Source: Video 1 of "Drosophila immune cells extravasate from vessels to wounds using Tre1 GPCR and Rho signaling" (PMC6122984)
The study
The authors look for a stage of Drosophila pupal development suited to filming how blood immune cells (hemocytes) behave in and around the wing, before and after laser wounding, and test genes that may act in these cells.

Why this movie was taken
It belongs to the basic description of the unwounded wing during normal development. One living pupal wing is shown in a single panel. Red: hemocytes, most likely nuclear RFP driven by the hemocyte driver serpent-Gal4 (srp-Gal4>UAS-nRFP, the genotype given for the related supplementary figure; not confirmed for this file). Blue: most likely injected fluorescent (Cascade Blue) dextran, which marks the fluid-filled space inside the wing. No wound or gene knockdown is indicated. The printed clock gives hours after puparium formation (APF), from 22 h to 33 h, over 125 frames; the exact frame interval is not stated. There is a scale bar, but its length is not given.

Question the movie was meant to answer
How are the hemocytes and the dextran-labelled space distributed in the wing over this period, and does either distribution change?

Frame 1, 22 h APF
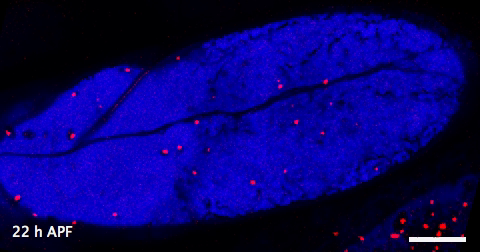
The pupal wing is a flattened sac of two epithelial sheets, dorsal and ventral, whose basal surfaces face each other across a space filled with hemolymph. Hemocytes, mostly macrophage-like plasmatocytes in flies, live in this fluid, where they clear debris and respond to damage. From other work, the sheets separate early in pupal life and later re-adhere basally, leaving veins as fluid channels between them. The movie asks whether this remodelling, without a wound, changes where fluid lies and where hemocytes can go.

At 22 h APF the wing is still an open compartment: dextran fills nearly the whole blade from hinge to tip, with no vein pattern confining it. Roughly two dozen hemocytes, marked by their probable nuclear RFP, are dispersed singly through both the future vein and intervein territory, so none of these regions seems closed to them. The long branched structure that excludes dextran is probably a trachea or sensory nerve crossing the lumen. The proximal fluid is smooth, whereas the distal blade and its margins are mottled with small dextran-free gaps, possibly basal epithelial projections or early contacts between the sheets. Neighbouring tissue outside the wing holds a denser hemocyte group. One frame cannot show whether these cells are crawling, drifting or attached.

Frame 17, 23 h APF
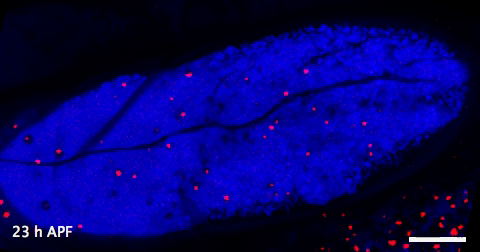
The wing remains one open, fluid-filled compartment, and its hemocytes are shifting position within it. Dextran still reaches from hinge to tip and no veins are outlined. Individual hemocytes wander along looping, reversing paths while the branched structure between them stays almost in place after one brief sample shift. Distal cells already lean hingeward: nine of twelve that could be followed end nearer the hinge, though by less than half a scale-bar length, while one ends tipward and proximal cells share no direction. Bulk hemolymph flow should carry neighbours together, so the independent paths suggest crawling on epithelial surfaces, although a weak current or local drifting could lie beneath them. Some nuclei sit inside rounded dextran-free spots, probably the hemocyte bodies displacing fluid.

The distal edge is changing slightly: the fluid boundary becomes more scalloped and appears to draw inward along the posterior distal margin. This may be the first basal approach of the two epithelial sheets there, but a changing focal plane could contribute. Any narrowing has not yet visibly excluded hemocytes from the blade.

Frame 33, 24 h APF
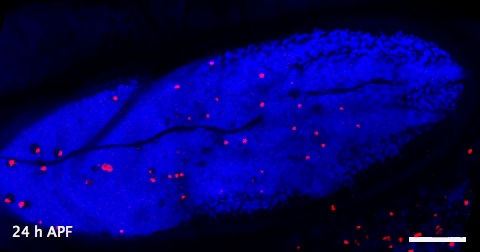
The wing's two epithelial sheets are probably starting to meet around the distal rim, while the hemocytes inside shift toward the hinge. The dextran becomes a lacy network along the tip, the anterior distal edge and the drawn-in posterior margin. This patterning builds steadily, which fits spreading basal contacts better than a brief focus change. The interior stays fluid-filled, and no veins are outlined yet.

All twelve mid-distal hemocytes that could be followed end hingeward, typically by about half a scale-bar length and at most by almost one, while the wing's outline and proximal branch hold nearly still. Five cells in the proximal blade edge the other way, toward the tip, so the two groups converge and more cells now sit in the proximal blade. Fluid squeezed from the closing rim could carry the distal cells but would not by itself bring the proximal ones toward them; local tissue movement or biased crawling could also contribute.

The long branched structure also loses continuity mid-blade, and the gap then widens. It may have broken or retracted, but it could simply have left the imaged depth.

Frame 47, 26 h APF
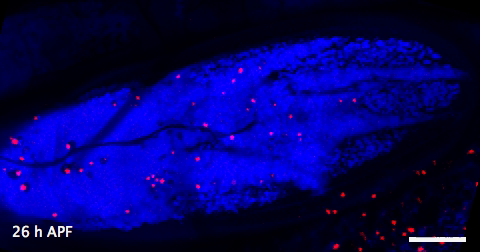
The wing's two epithelial sheets are now probably adhering selectively in future intervein territory, leaving the first vein channels open between the contacts. Three lacy dextran patches flank smooth corridors running to the tip, one along the distal dark structure and one posterior to it. These probably foreshadow veins L3 and L4, with a fluid gap between the two posterior patches likely marking distal L5. This refines my "closing rim": contact is patterned, not uniform. Within each patch, the residual dextran probably lies between basal projections of cells not yet fully sealed together.

The patch between the two corridors spreads gradually hingeward. Its lacework dims late in the interval, but the smooth L3 corridor beside it dims too while the hinge fluid does not, so the distal blade drifting out of the imaged depth is at least as likely as fluid being squeezed out. Hemocytes stay almost entirely in open fluid; two sit just ahead of the patch's front. One probable track moved toward the tip, then back as the patch grew, which suggests local exclusion but not whether the cells crawled or were pushed. The rest of the blade remains broadly open.

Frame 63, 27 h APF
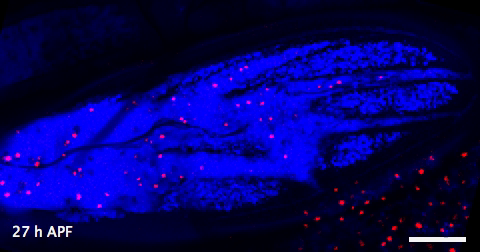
The two wing sheets are now dividing the blade into recognisable veins and intervein territories. The distal patches of probable basal contact spread hingeward and gain sharp, dextran-free borders, while smooth fluid persists as narrower L3 and L4 channels. A new mottled island grows mid-blade, probably between L4 and L5. The open gap separating it from the more distal patch may foreshadow the posterior crossvein, and a smooth anterior band is probably L2.

The distal lacework and the L3 channel beside it regain brightness together within about half an hour, which fits a change of imaged depth. Dextran therefore remains between the cells of the patches, which probably still touch only in places.

Hemocytes increasingly keep to the open routes. The small group ahead of the L3–L4 patch probably shifts sideways into the L3 channel as the patch reaches its position. Another hemocyte in that channel moves hingeward, then partly back toward the tip, which favours crawling over steady flow, although pulsing hemolymph could also do this.

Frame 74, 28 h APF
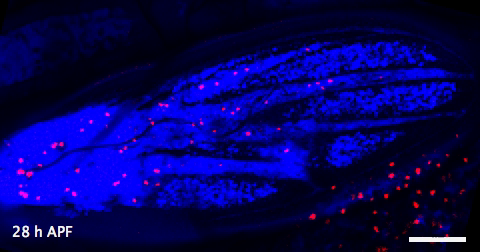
The wing sheets are now closing the mid-blade between L3 and L4, splitting the last broad distal lumen into separate vein channels. A dextran-poor wedge spreads hingeward from the L3–L4 patch at a nearly steady pace, covering about 1.3 scale-bar lengths in roughly an hour, while smooth fluid persists along L2, L3, L4 and L5. The gap between the two posterior patches stays filled and holds one hemocyte, supporting its identity as the future posterior crossvein.

Unlike the lacy distal patches, this wedge is almost empty of dextran, so displacement of fluid is likely here. The distal lacework may be fluid trapped between earlier contacts.

The closing tissue also sorts the hemocytes. Two neighbours near the wedge's front part to opposite sides, one into L3 and one into L4, and the mid-blade cluster thins into the flanking channels. The front outruns the cells' own hingeward movement, so they slip aside rather than being driven straight ahead of it. Such divergence argues against one shared current, but not between sideways pushing and crawling. The proximal blade remains an open, hemocyte-rich reservoir.

The branched cord that was interrupted mid-blade can be traced again as a slack, bowed strand rising to L3. It probably never broke, and returns to the imaged depth as the lumen flattens.

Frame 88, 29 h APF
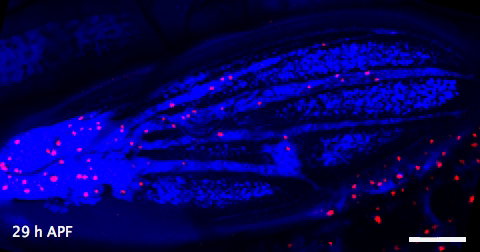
The wing sheets are now closing the proximal intervein regions, so separate L2, L3, L4 and L5 channels run back to the remaining hinge-side reservoir. Between L3 and L4, a small dextran-free opening lies well ahead of the advancing wedge, on its hinge side, then elongates toward it. Closure therefore isn't just one front spreading hingeward; basal contacts probably also start at new sites and merge. Parallel gaps separate L2 from L3 and L4 from L5, while a narrower but still filled posterior crossvein joins L4 to L5.

Hemocytes travel almost entirely along these channels, in both directions. The mid-blade cluster moves down proximal L3 toward the hinge, while some distal L3 cells edge tipward. In L2, one cell moves hingeward by about half a scale-bar length in the second half and cells at the vein's root follow, yet two neighbours barely move and the most distal cell heads tipward. In L4 a large cell moves hingeward while its neighbour near the crossvein edges the other way. Opposing paths within one vein argue against a single current even there, though tissue movement could add to the hingeward bias. Two hemocytes now occupy the L4–crossvein junction. More nuclei crowd the shrinking reservoir, perhaps displaced from the blade, entering from the body, or brought into the imaged depth; hinge contraction, known from other work (PMC4574473), could also concentrate them.

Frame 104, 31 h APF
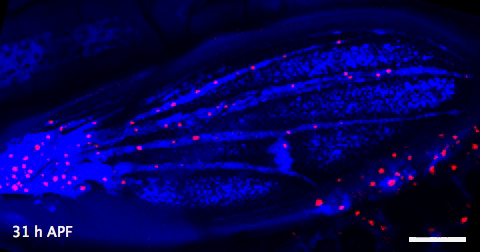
The two wing sheets now seem to be tightening an established vein plan: L2, L4, L5 and the posterior crossvein narrow gradually but stay continuous with hemolymph. Proximal intervein closure also advances toward the hinge. The reservoir's distal edge retreats and its anterior part splits into thin streaks, while the crossvein shifts little, so local closure or hinge contraction explains this better than sample drift. In the distal L4–L5 patch and proximal L3–L4 patch, lacework becomes finer and dimmer while the distal L3–L4 lacework stays bright. Trapped fluid is probably thinning unevenly, though focus could contribute.

Hemocytes in the blade now form loose single files, nearly all within veins. In L4, the large cell keeps moving hingeward while one of two cells near the vein's root advances more than half a scale-bar length into it and the other shuttles back and forth. Such movement past one another within one vein again favours crawling over flow. Some L2 cells also head tipward, with reversals. Nuclei remain crowded in the smaller reservoir.

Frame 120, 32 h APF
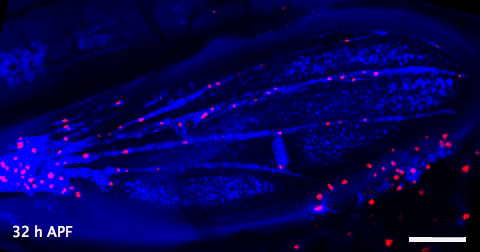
The wing sheets now resolve a second cross-connection, probably the anterior crossvein: dextran along a line between proximal L3 and L4 was faint but never fully lost, and it now brightens into a strand joining the two veins, with a hemocyte at each end. Early in the interval one hemocyte leaves L3, reaches the edge of L4 beside the large cell, and returns to L3 within about half an hour, so the route is passable at least part way before the strand is conspicuous. Residual lumen widening or becoming distinct as tissue around it closes fits this better than a wholly new opening. The posterior crossvein tightens to a narrow channel, and intervein lacework generally dims. The reservoir retreats further and frays into separate vein roots. The posterior crossvein hardly moves, so local closure or hinge contraction still fits best. Distal L2 loses much of its dextran signal; a hemocyte nucleus there stays clear, so loss of focus alone is a weaker explanation than a thinning lumen.

Hemocytes still use these narrow channels. In L4, the large cell's probable track runs steadily hingeward by over a scale-bar length, while a cell beyond the crossvein moves hingeward, then back past its start, and the most distal ones stay near their places. Another cell crosses the posterior crossvein toward L5 and stops at the junction. These independent paths strengthen the case for crawling.

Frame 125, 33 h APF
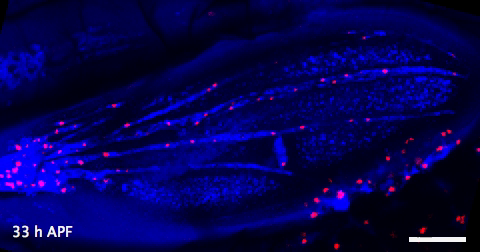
The wing's vein plan is now essentially stable, and hemocytes patrol a channel network rather than the open blade they occupied at 22 h. L3, L4, L5 and the posterior crossvein still carry dextran, although the crossvein and the middle of L3 thin slightly. The intervein lacework changes little, and nuclei remain crowded in the hinge reservoir.

A hemocyte at the L3 end of the probable anterior crossvein seems to cross to L4, then turn tipward, while its L4 neighbour heads hingeward. The strand it followed fades by the end, so this connection brightens and dims; it may be narrowing or leaving focus. A cell using it supports a real passage between the veins.

In L4, the large cell keeps creeping hingeward. Farther out, one cell abruptly speeds up hingeward late in the interval, covering about 0.4 of a scale-bar length between two frames, as two neighbours edge tipward, again favouring crawling, though brief local flow could cause the burst. The cell at the crossvein–L5 junction stays put.

The largest rearrangement lies outside the wing, in what is probably the neighbouring abdomen, where hemocytes and dextran pockets shift together, probably through movement of that tissue or its fluid.

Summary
The pupal wing is two epithelial sheets around hemolymph, and their basal re-adhesion decides where fluid and hemocytes can go. At 22–23 h APF the lumen is open: dextran fills the blade, and hemocytes lie scattered singly across future vein and intervein territory. From about 24 h, dextran becomes lacy around the distal margin, probably as basal contacts form, and distal hemocytes shift hingeward. By 26–27 h these patches flank smooth corridors, the future veins. At 28–29 h the mid-blade and proximal interveins close, partly from new sites, leaving L2–L5 and the posterior crossvein open to a hinge-side reservoir. Hemocytes leave the closing regions and travel along these channels. By 31–33 h the veins have narrowed, the posterior crossvein to under a third of its 29 h width, the reservoir has shrunk to about a quarter of its 27 h area, and hemocytes form loose single files. Neighbours in one vein move in opposite directions and some reverse, which favours crawling over simple carriage by flow, although net movement often leans hingeward. Sheet contact itself is inferred, because the epithelium is unlabelled.

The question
Both distributions change. Dextran goes from nearly the whole blade (22 h) to smooth vein channels, a proximal reservoir and residual intervein lacework (31–33 h). Hemocytes go from dispersed throughout the blade (22–24 h) to almost entirely within veins and crowded at the hinge (31–33 h); 28 h shows the transition. The movie answers this descriptive question clearly, within one wing and its imaged depth. It only partly shows why: hemocyte confinement follows the closing lumen in time and place, but crawling, pushing and flow are not fully separated. The probable anterior crossvein stays faintly filled, brightens near 32 h and dims again; one hemocyte crosses it, so it is passable at least then. Distal L2 fades steadily although a nucleus there stays clear, so its patency is uncertain.

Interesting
1. Intervein tissue keeps lacy dextran after hemocytes have left, to 33 h in the distal patches. Fluid may persist in pockets too small for hemocytes, so cell exclusion could precede full sealing. In other work, protrusions linking the two sheets gather into bundles in future interveins before re-apposition (PMC10897427); such bundles could make the dextran-free gaps in the lace. Moderately sure; trapped or internalised dextran is an alternative. Test with labelled membranes and integrins, z-stacks, dextrans of different sizes, and photobleaching recovery.

2. Visible hemocytes in the imaged wing rise from about 30 to about 80, with the blade roughly doubling by 27 h and the hinge rising over fourfold by about 30 h. They may enter from the body, be concentrated by lumen closure and hinge contraction, or come into the imaged depth as the lumen flattens; early on, some rounded dextran-free spots lack a visible nucleus. The crowding is clear, its cause is not. Test by photoconverting body or wing hemocytes before 24 h and counting through full depth.

3. Hemocytes in L4 move both ways, some pause at crossvein junctions, and one enters the probable anterior crossvein and turns back. This could be undirected patrolling along vein walls, with junctions as choice points. Fairly sure of bidirectionality, unsure about junctions, seen in few cells. Test by tracking hemocytes alongside inert beads, and by impairing hemocyte Rac or integrin.

